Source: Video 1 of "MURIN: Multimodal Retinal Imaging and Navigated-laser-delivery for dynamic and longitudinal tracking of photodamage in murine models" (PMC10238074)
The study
The authors built an instrument that images the retina of living, anaesthetised adult mice by scanning laser ophthalmoscopy (SLO, fluorescence) and optical coherence tomography (OCT, tissue scattering) while a steerable 532 nm laser makes lesions at chosen sites. They test it for following laser injury.

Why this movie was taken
It shows imaging at the same time as lesioning, with 4 successive pulses (6 mW, 200 ms each) at each location. The text indicates a Müller glia-tdTomato reporter mouse (Rlbp1:CreER; Rosa ai14) without the microglia-GFP reporter. Top: SLO view of the retina, with the red channel (558-706 nm) collecting tdTomato fluorescence and the green channel (498-520 nm) collecting shorter wavelengths, both under 488 nm excitation. Bottom: OCT cross-section in grey, brighter where scattering is stronger. SLO was acquired at 7.8 frames per second; the time between movie frames is not stated. No scale bar is visible in the frames shown.

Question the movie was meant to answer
Do retinal fluorescence and scattering change during laser pulses, where, and does repeating the pulses matter?

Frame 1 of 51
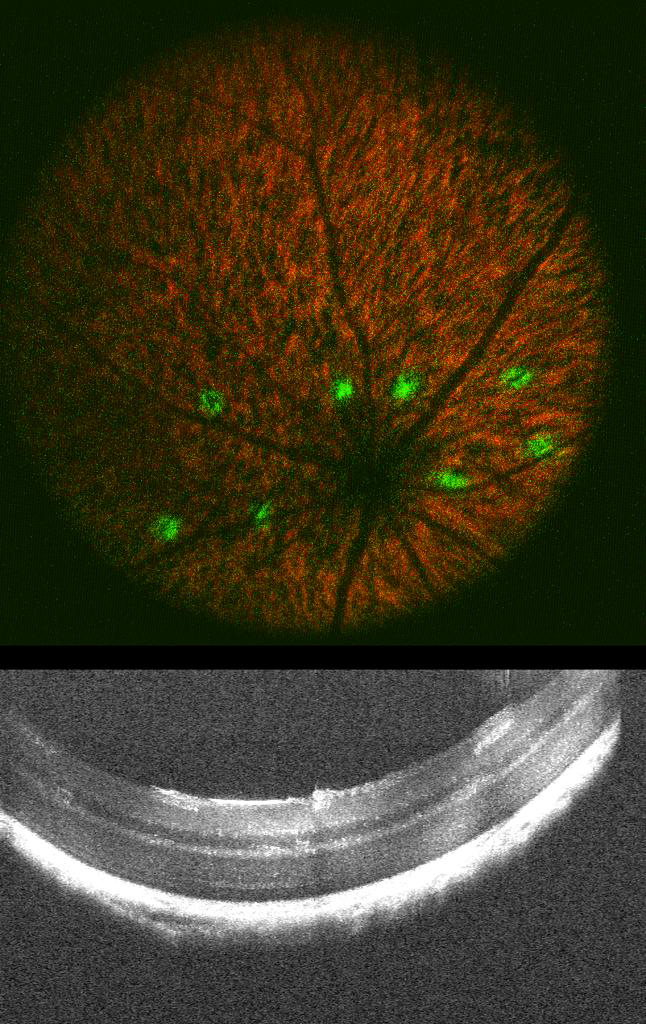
This is the retina of a living, anaesthetised mouse, in which light crosses the inner neurons before reaching the photoreceptors and, behind them, the pigment epithelium that supports them. Müller glia span most of this depth, buffering ions and water and supporting neurons. Their tdTomato fills the fundus with fine streaks converging on the optic disc, probably glial processes and endfeet moulded around bundles of ganglion cell axons. Blood vessels radiate from the disc as unlabelled, absorbing gaps.

In cross-section, the scattering synaptic layers alternate with the darker nuclear layers, above the intensely scattering pigment epithelium and choroid. The raised spot on the inner surface, with a faint shadow beneath, is probably a vessel.

The 532 nm pulses should be absorbed mainly by melanin, and by haemoglobin in vessels, heating neighbouring cells. The experiment asks whether fluorescence and scattering change as that heat accumulates or injures tissue.

The retina is not pristine: eight discrete patches around the disc already emit in the short-wavelength channel, probably at earlier laser sites. At seven of them the glial tdTomato is also a quarter to a half weaker than nearby. Without a microglial GFP reporter, this pairing suggests that light or heat altered tdTomato itself, although bleaching plus new autofluorescence would look similar. Outer-retinal scattering is already hazier to one side of the vessel, perhaps from earlier injury, but the main layers remain continuous.

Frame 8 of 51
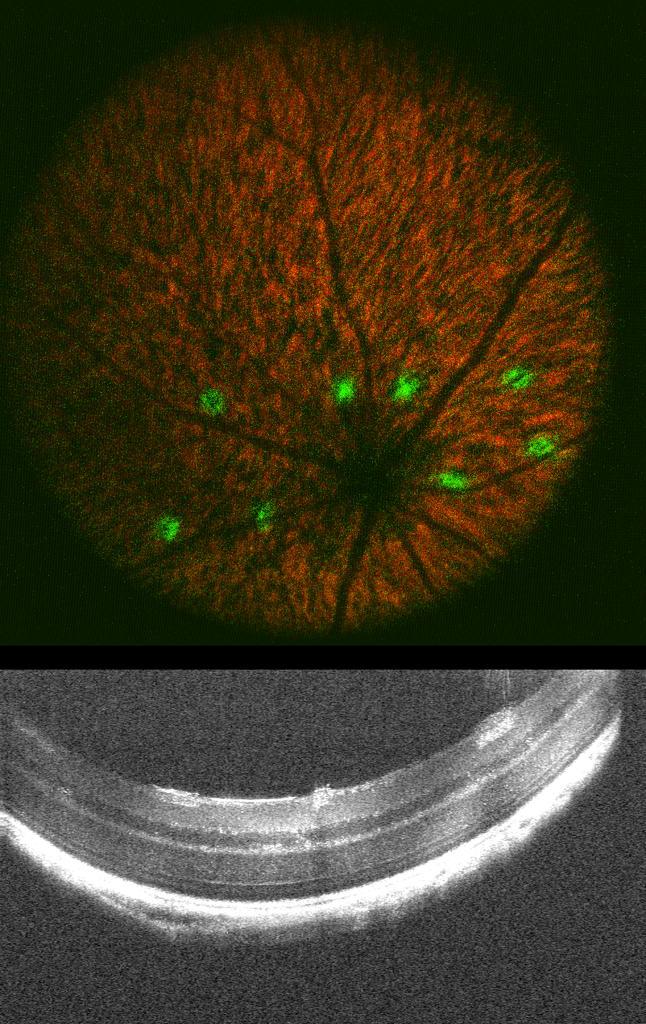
The retina holds steady over this interval, with no sign of a new injury. The same eight patches around the disc keep their positions and approximate brightness, so they come from something that persists in the tissue, as expected for a lasting chemical change at older lesions rather than light from a passing pulse. No new patch appears, and the Müller glial tdTomato shows no local loss or gain.

In cross-section, the outer-retinal haze beside the vessel also persists, which supports an established change in the tissue rather than a brief heating response. The thin line above the pigment epithelium is probably the external limiting membrane, where Müller glia and photoreceptors are joined by adherens junctions. It looks clearer now, but it sharpens and fades from scan to scan, probably with small eye movements, so this is not a structural repair.

Either no pulse has yet reached the imaged tissue, or its effect is too small to see. This interval therefore serves as a baseline.

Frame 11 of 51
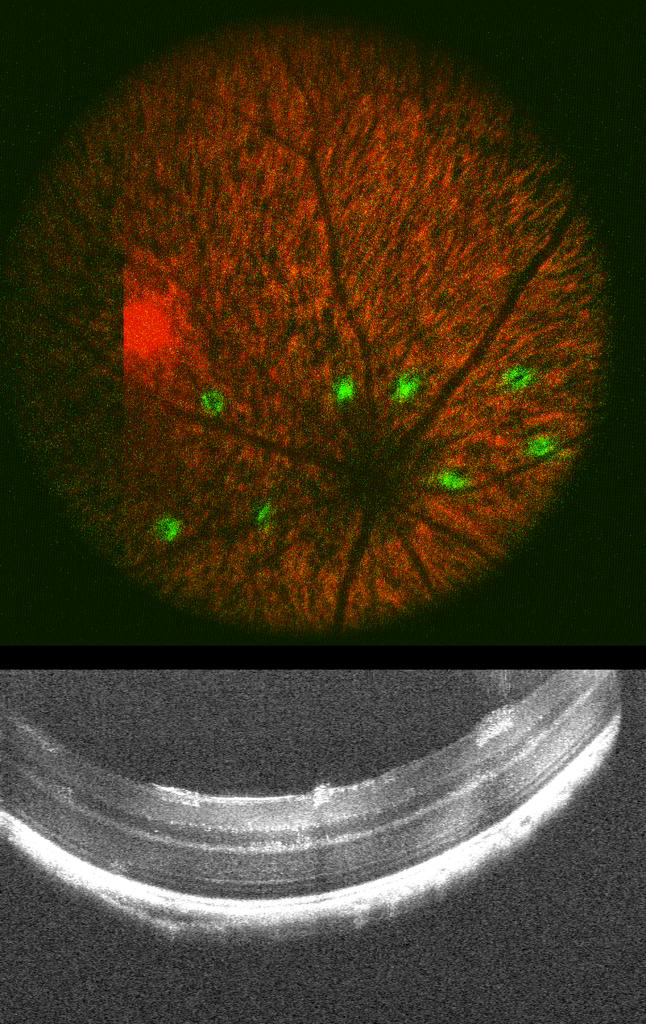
The first visible laser pulse is now reaching the retina, at a site peripheral to the nearest older patch and away from the disc. The Müller glia there abruptly shine in the tdTomato channel. New protein could not appear this quickly. Most likely, 532 nm light excites tdTomato already in the glia far better than the 488 nm scan does, since the protein absorbs best near 554 nm (PMC3443454). The patch's straight edge fits light switching on partway through a scan, rather than a tissue boundary, and the fainter glow one frame earlier is a blend of the dark and lit scans.

The flare marks where light is delivered and is not itself injury, but the outer retina has already responded. A small scattering focus has stood just inside the pigment epithelium since frame 9, where the tissue was uniform through frame 8, at about the lateral position of the target. It precedes the displayed flash, so the two views are probably not exactly synchronous. Heated melanin may already be disturbing the adjacent photoreceptor segments. Short-wavelength emission at the target has not yet risen, as expected if this scan crossed it just as the light came on, and the eight older patches are unchanged.

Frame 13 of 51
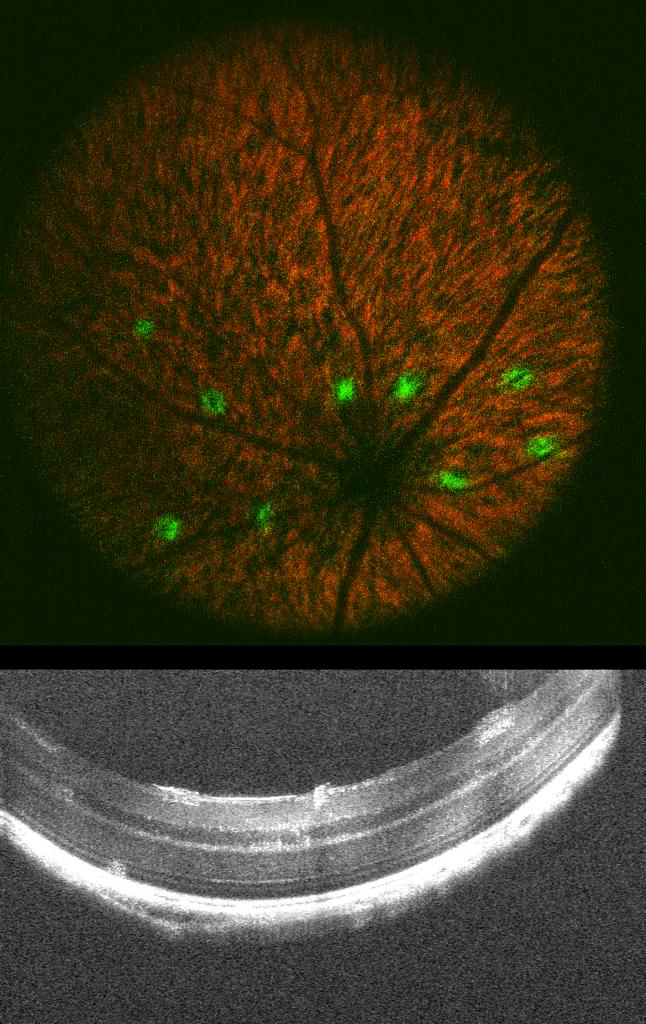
The laser has now left a lasting change both in reporter fluorescence and in the outer retina. As the flash fades, tdTomato around the target returns to its earlier level, supporting brief 532 nm excitation of existing protein. At the target itself it settles about a fifth below its starting level, lowest in the middle, and a small ninth patch of short-wavelength fluorescence appears in the same spot. The paired loss and gain suggest that tdTomato in the Müller glia is being photoconverted, though bleaching together with heat-altered flavins or pigment, or scattered 488 nm light, could contribute. It is too fast for microglial recruitment or new protein. In the study's companion movie of larger photodamage patches, which the authors title photoconversion, red emission falls by more than half while short-wavelength emission nearly triples.

In cross-section, the scattering focus just inside the pigment epithelium is now clearly brighter, while the inner layers above look unchanged. This depth fits melanin heating the adjacent photoreceptor outer segments, where proteins probably denature and scatter more light. Only one clear flash is visible so far, so any role for repeated pulses remains open.

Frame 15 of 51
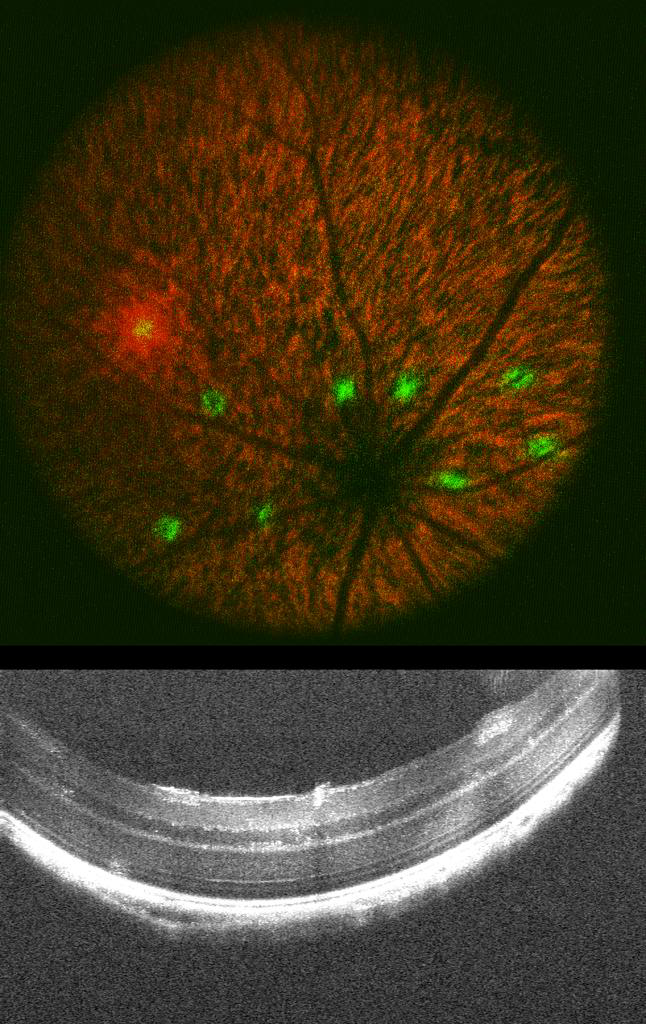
The laser is reaching the same site again, probably with the second of its four pulses. Between flashes the Müller glia showed no excess tdTomato signal, and now they glow around the target once more. This on-off behaviour again fits direct 532 nm excitation of existing protein. Red emission is strong over the core too, so the first exposure removed only part of it. The glow spreads well beyond the small short-wavelength patch, probably because tissue scatters laser light sideways into surrounding glia, so its width should not be read as the width of injury.

The ninth patch held nearly steady through the dark interval and now gains about a quarter in signal and spreads somewhat as the new light arrives, while an older patch nearby does not change. A second dose is therefore probably converting more fluorophore, rather than the patch ripening by itself in the dark. In cross-section, the outer-retinal focus persists. It looks fainter than in some scans, but its contrast alternates from scan to scan, so this is not relaxation. The inner layers look unchanged.

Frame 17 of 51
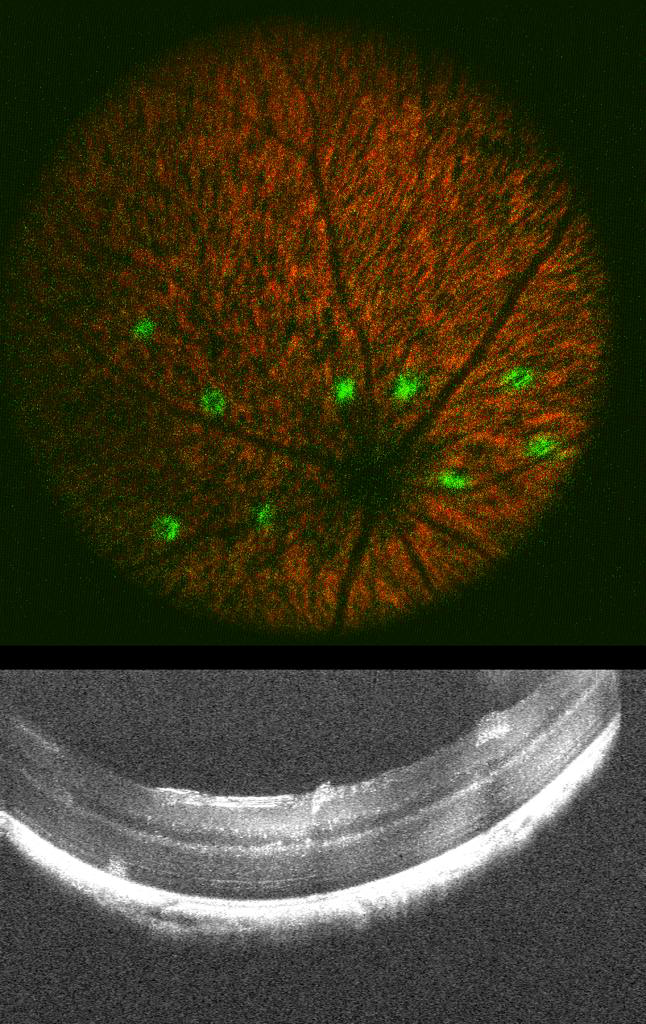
The second exposure has ended, leaving the outer-retinal injury in place. The nearly identical glow in two successive movie frames comes from one laser-lit scan shown twice by blending, so it does not measure pulse length. Müller glial tdTomato around the target then fell back to its surrounding level, but at the target it is now about a quarter to a third below its level before any laser, slightly lower than after the first exposure. The ninth short-wavelength patch keeps the ground it gained. More of the reporter here has been converted or bleached, while the neighbouring glia have not visibly lost theirs.

In cross-section, the focus above the pigment epithelium is more prominent and seems to reach a little further inward among the photoreceptors. The second pulse may have denatured more protein or swollen the outer segments. However, the vessel's profile also changed, so the section may have shifted, and one scan cannot establish growth. The inner layers remain continuous.

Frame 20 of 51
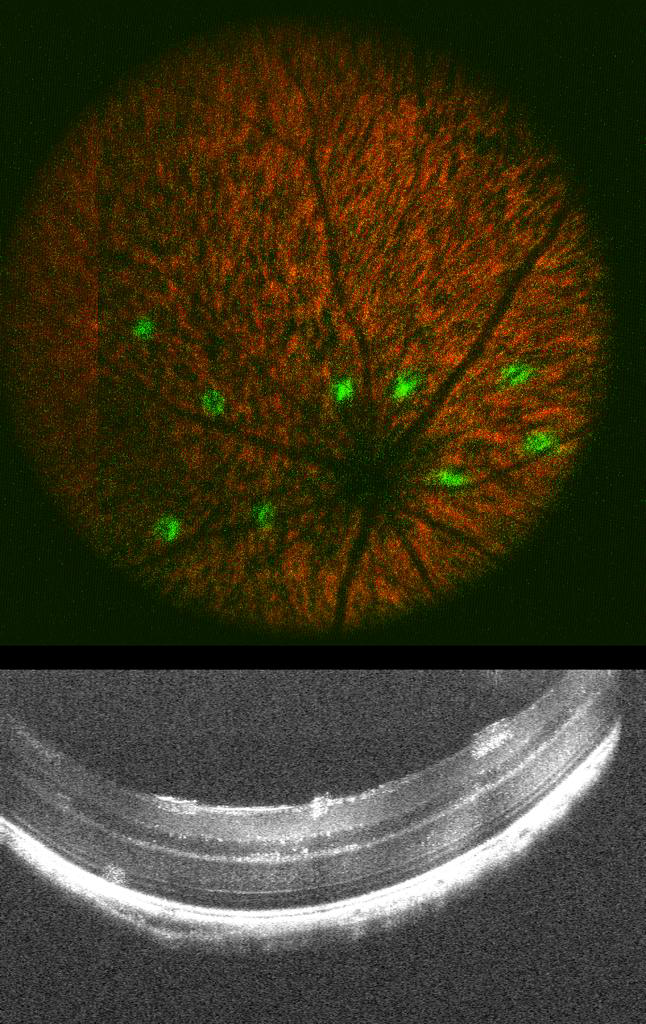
The retina is receiving its third pulse at this site. The light first showed as a weak brightening of Müller glial tdTomato on the far side of the disc in frames 18-19, after the scan had already passed the target, and it continues here as a glow in the peripheral glia that stops at a sharp straight edge short of the target. The two strips are the two halves of one pulse, caught by successive scans, so the target itself was never scanned while lit. The glow reaches tissue far from the target, presumably through light scattering within the eye, further evidence that it maps stray light rather than heating.

The ninth patch persists at about its previous brightness. The scattering focus faded, then became distinct again just inside the pigment epithelium, while the photoreceptor layers sharpened elsewhere too. Its changing prominence over these few scans therefore partly reflects scan quality as the eye moved, so growth cannot yet be judged from it. A local, lasting photoreceptor change still fits, and the inner layers remain continuous.

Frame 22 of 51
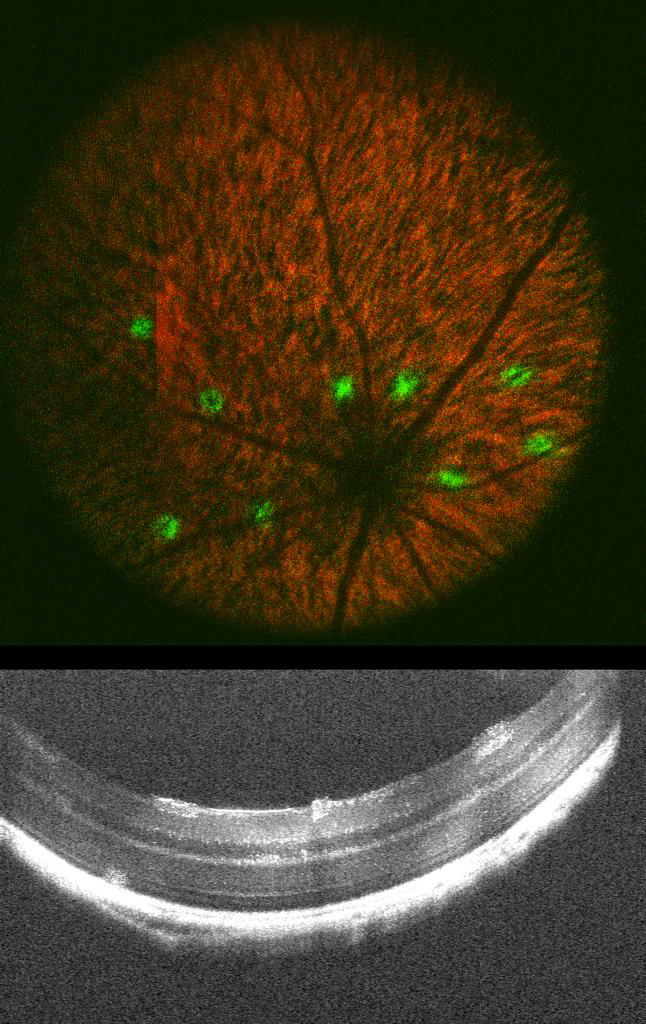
Laser light has switched off and come back on, exciting Müller glial tdTomato in what is probably the fourth pulse here, and the chemical change has grown. The glia returned close to baseline in the intervening frame. Those just disc-ward of the ninth patch now glow strongly up to a sharp straight edge beside it, while tissue beyond that edge is dark, because the light came on just after the scan had passed the target. Each pulse seems to light only about six tenths of a scan, less than a 200 ms pulse should at 7.8 scans per second, so the stated timings do not fit this movie exactly.

Although unlit in these scans, the ninth patch has gained roughly a quarter in short-wavelength signal since frame 20 and spread, while an older patch nearby kept its brightness. The third exposure therefore probably added to the change instead of leaving it as it was. The outer-retinal scattering focus is also stronger than after the first exposure, though still local and beneath intact inner layers.

The nearest older patch is a ring with a dim centre, perhaps because fluorescent material was destroyed or lost where heating was greatest.

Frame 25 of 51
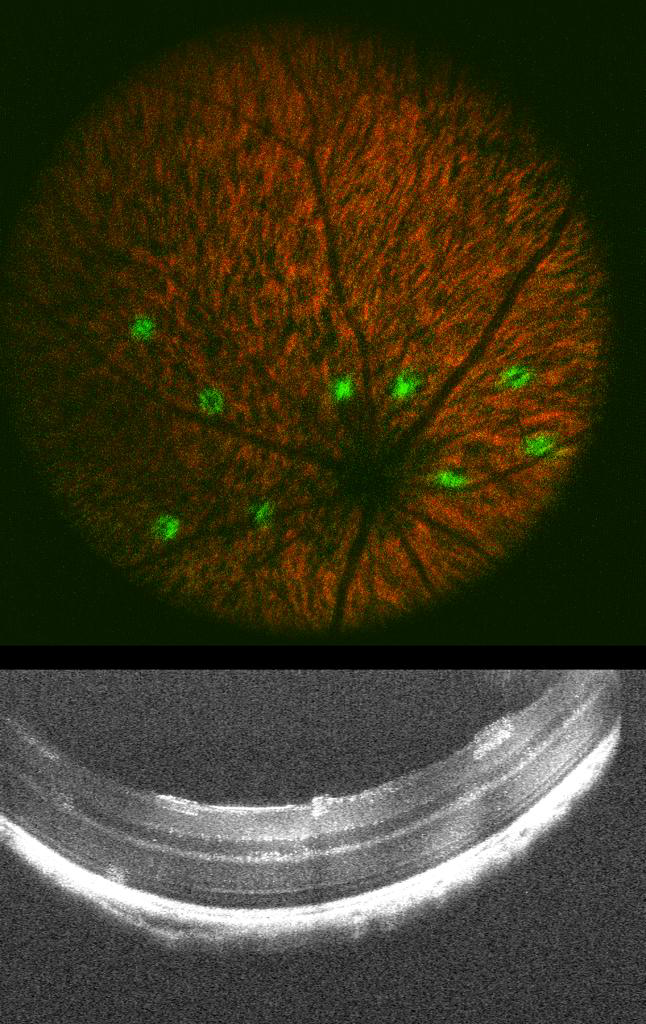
Laser illumination has ended, and the Müller glia around the target are back to resting tdTomato emission. The disc-ward glow first strengthened behind the same straight edge, as blended copies of one lit scan would, and then vanished without leaving a bright halo. The neighbouring glia therefore keep their reporter at this resolution. At the target, however, a small dark spot remains: tdTomato there is about two fifths below its level before the laser, in the same place as the short-wavelength patch. That pairing again fits photoconversion of tdTomato in the exposed glia, with bleaching plus another new fluorophore as the main alternative, and neither shows whether those glia are healthy.

With four exposures now delivered, the ninth patch carries nearly twice the extra short-wavelength signal it had after the first, and the last exposure added only a little. The outer-retinal focus remains just inside the pigment epithelium, brighter than when it first appeared, beneath continuous inner layers. The change has thus accumulated over the pulses but stayed confined to the target.

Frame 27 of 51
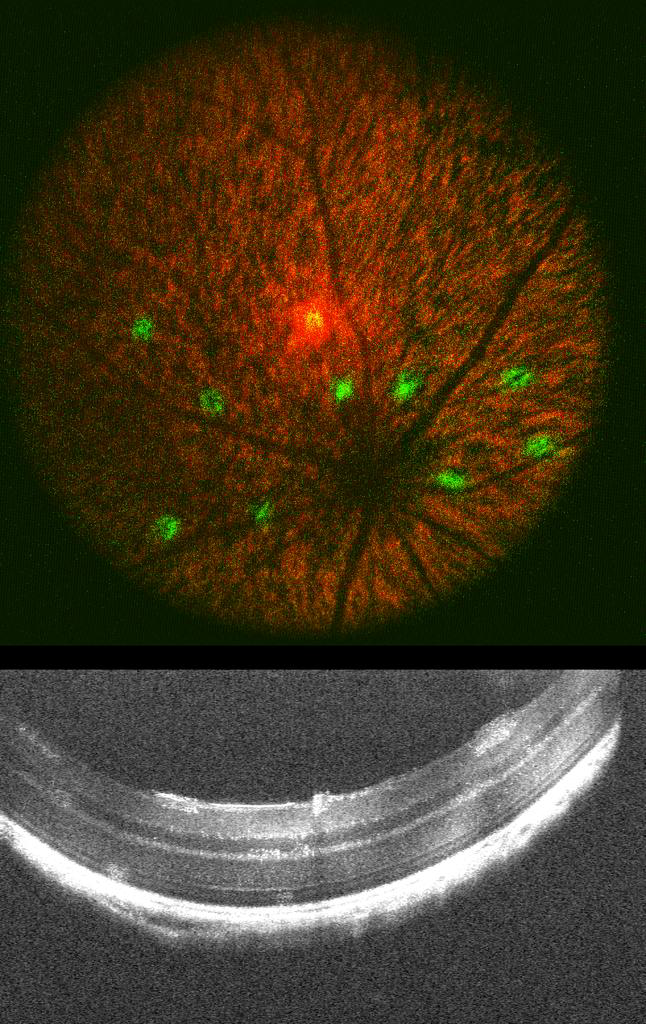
The laser has moved to a second target, beside a vessel and peripheral to an older patch, and this spot of outer retina already seems to be injured. Müller glial tdTomato flares around it, again probably direct 532 nm excitation, and the red glow has a core that is also bright at short wavelengths. Fluorescence normally emits at wavelengths longer than its excitation, so 532 nm light should not produce that core signal; more likely, 488 nm light excites newly altered molecules, probably photoconverted tdTomato as at the first site, although laser leakage is possible. The first site's opening flash had no such core. There the scan crossed the target just after the light came on, whereas here the light had been on for part of the scan, so the change needs some exposure but develops within a single pulse.

In cross-section, a small scattering focus has appeared just inside the pigment epithelium, already visible one frame earlier when the target was only faintly lit. It is offset from its target much as the first focus was, which supports the section crossing both sites. Rapid protein denaturation or outer-segment disruption is likely, while the inner layers look unchanged.

The first site's patch and focus persist without further growth.

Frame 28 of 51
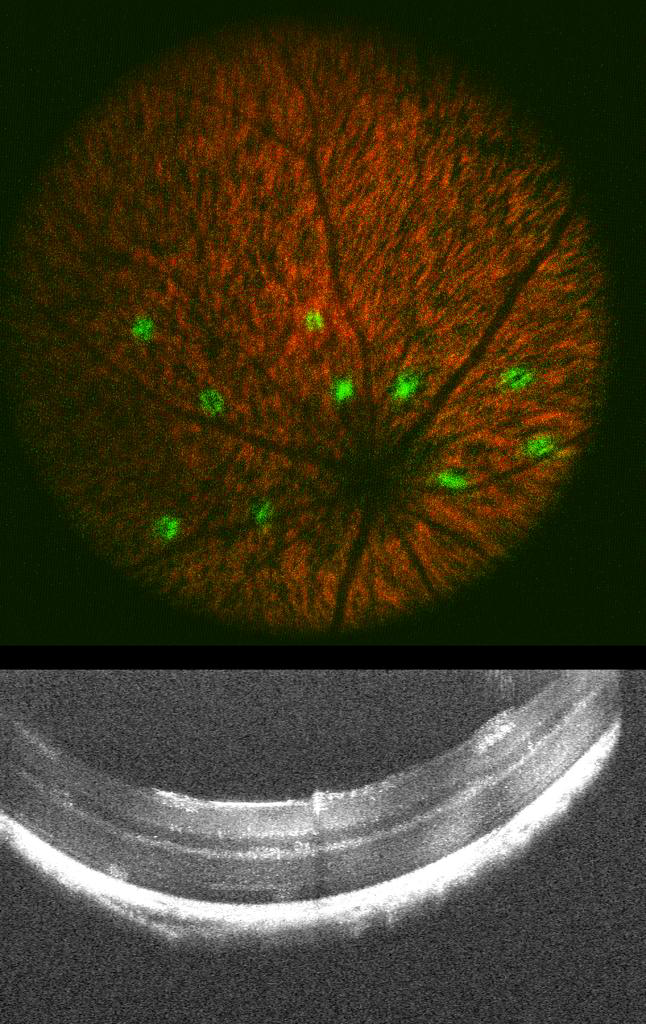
The second exposure has ended or nearly ended, leaving a tenth short-wavelength patch at its target. Müller glial tdTomato around it has dropped almost to the surrounding level, with only a faint halo, perhaps residual laser light or a blended frame. The core stays bright at short wavelengths without the flare, which argues against the laser leakage I considered and favours altered molecules excited by the 488 nm scan. As at the first site, a single visible exposure seems enough to produce this signal.

Unlike most older patches, this one also emits in the tdTomato channel. Intact reporter in overlying glia, broad emission from fresh photoproducts or a trace of the flash could each explain that; later frames may separate them.

In cross-section, the new outer-retinal focus is harder to distinguish, but the neighbouring outer layers have blurred too, so this is not evidence of recovery. The first site's focus persists, and the inner layers remain continuous.

